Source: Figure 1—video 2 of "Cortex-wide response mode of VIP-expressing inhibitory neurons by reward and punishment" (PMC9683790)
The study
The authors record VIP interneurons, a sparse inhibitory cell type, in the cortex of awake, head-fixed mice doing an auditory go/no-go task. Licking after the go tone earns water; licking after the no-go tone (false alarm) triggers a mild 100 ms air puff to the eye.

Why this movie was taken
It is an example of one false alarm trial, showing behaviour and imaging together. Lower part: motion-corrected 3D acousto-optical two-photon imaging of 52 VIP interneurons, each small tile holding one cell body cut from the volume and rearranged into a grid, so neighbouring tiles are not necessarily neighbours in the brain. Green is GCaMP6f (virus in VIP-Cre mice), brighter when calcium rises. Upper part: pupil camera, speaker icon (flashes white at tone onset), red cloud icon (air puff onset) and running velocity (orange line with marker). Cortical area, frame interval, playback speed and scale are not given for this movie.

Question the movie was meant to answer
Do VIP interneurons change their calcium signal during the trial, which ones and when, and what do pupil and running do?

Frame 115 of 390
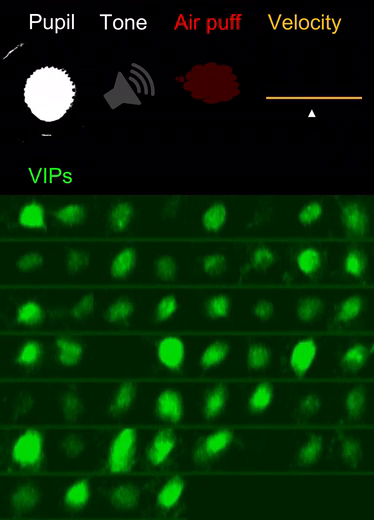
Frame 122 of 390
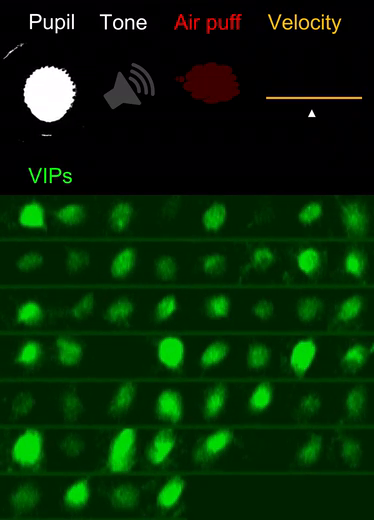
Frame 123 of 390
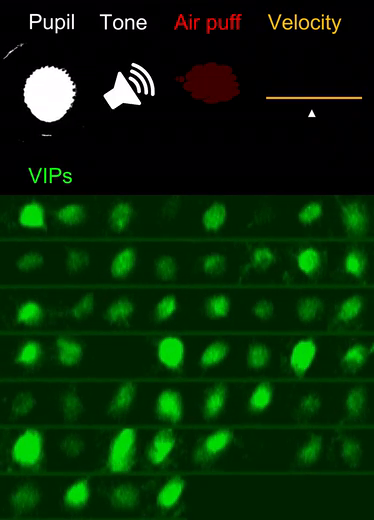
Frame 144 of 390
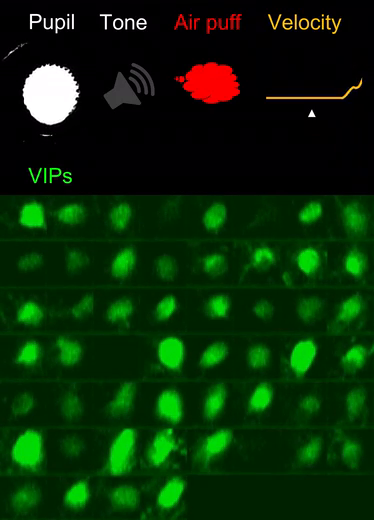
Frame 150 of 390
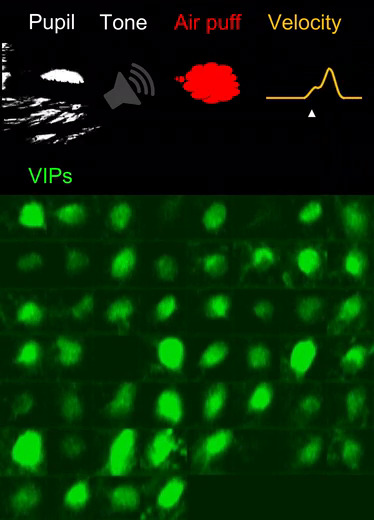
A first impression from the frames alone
Broad VIP recruitment and pupil dilation start after the tone but before the puff can act. Seen: by 144, when the puff icon lights, about 30 somata have gained more than a tenth of their signal and the pupil is about 8% wider, while the eye stays open until about 150. Equal waiting periods gave only three to ten such cells. Inference: sound, decision, licking or anticipated punishment drives this first phase. Smoothing by a trailing average means the true onset lies closer to the tone than it looks.

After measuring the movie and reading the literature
VIP cells brighten before the air puff
In one wrong-lick trial, 37 of 51 imaged inhibitory cells brightened between the warning tone and the air puff while the pupil widened, a first step that the paper's own averaged plots already show.

What the movie cannot tell comes first. It is one trial, heavily averaged in time, without lick marks and without a correct-rejection, hit or passive-tone movie beside it. The cause of the early rise is therefore untested.

The rise itself is there. Between the tone icon (frame 123) and the puff icon (144), 37 of 51 cells brighten by more than a tenth once saturated pixels and tile surround are removed; equal stretches of the later waiting period reach at most 14. The pupil gains 17% in area, against at most 3% earlier. The lids close only at 147-148.

Could averaging have pulled the puff response backwards? A centred average of 17 frames first feels the puff at frame 136. By 135, 28 of 51 cells have already brightened by more than a tenth, against at most 8 in late waiting windows. A wholly forward average could reach frame 128, and the window before that is too short to decide (1 of 51). The near-zero start and the kink at frame 18 instead fit a trailing average, which delays signals.

Two measurements go against a clean story. Just after the start-up ramp, windows between frames 20 and 59 are nearly as broad, up to 33 of 51 cells; with these included, 32 of 51 cells still exceed their own largest waiting change. That rise slows while the pupil shrinks, but I cannot explain it. And the pupil begins creeping at about 117, before the tone icon, so 'after the tone' is too firm for the pupil. VIP cells show no unusual change from 112 to 122.

The likeliest drive is a mixture of cue, lick decision and arousal. The puff follows the triggering lick by 0.5 s, so if the icon lasts the stated 0.5 s the lick falls almost on the tone (inference). Specific anticipation of punishment has no support, because Hit averages rise before reward too.

The source already shows this. Author response image 4 plots a first step between tone and outcome and a second at outcome, in three example mice, one of them still. Fig 2 averages climb before reinforcement, and false alarms with arousal show pupil and VIP rising before outcome. Fig 1D's false alarm average is an exception. Pupil dilation before and during false-alarm licks and anticipatory VIP ramping are known independently. Only the single-trial count is new, and its contrast with the 15% cue-responsive cells may reflect different statistics. Real, ordinary, already plotted.

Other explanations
1) Smoothing pulls the puff response earlier. Centred average: excluded for the 28/51 cells up by frame 135. Fully forward average: not excluded by that test; against it stand the near-zero start-up ramp and two slope phases. About 0.05.
2) Spontaneous or start-up drift. For: frames 20-59 are nearly as broad (33/51). Against: decelerating, opposite pupil trend, quiet from frame 60. About 0.08.
3) Arousal rising before the tone. For: pupil creep from about 117. Against: VIP cells show no unusual change over 112-122; the pupil excess is tiny and icon synchrony unverified. Contributor about 0.3, sole cause about 0.07.
4) Running. Against: calcium rises about 20 frames before the velocity bump enters the plot, and the paper's still mouse shows the same first step. About 0.03. Axial brain motion is untested; lateral shift <=0.2 px. About 0.05.
5) Surround contamination: 37/51 remain after subtraction.
6) Anticipated punishment specifically: untested, and unsupported because Hit averages rise before reward too.

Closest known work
PMC9683790 (source, opened): same task, cells and trial type; image 4, Fig 2 and Fig 3 supp 2 already plot the two-step rise and the pre-outcome pupil rise. Left as new: only a per-cell count in one smoothed trial (37/51). PMC5088187 (passages read): pupil dilates before and during licking in Hit and false alarm trials, with some dilation before the stimulus; no VIP imaging, tactile task. PMC7043888 (passages read): VIP cells ramp before expected or omitted familiar images, not explained by pupil or running; visual task, no punishment. PMC4850419 (passages read): VIP cells fire soon after a whisker stimulus in a lick-report task; 19 cells, no puff. PMC12219055 (search entry only): not opened.

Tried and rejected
Onset by broken-line fit on 12 strictly unsaturated cells was dominated by one cell rising from about 115 and was dropped. Per-cell onset order rejected: fits scatter 109-138. Pre-tone VIP recruitment rejected: 112-122 looks like waiting. Leading-window test (122-126) undecided. Lateral motion and surround contamination rejected as sole causes. Running rejected. Early-movie rise kept as an unexplained caveat. Searches gave no closer match than the source.

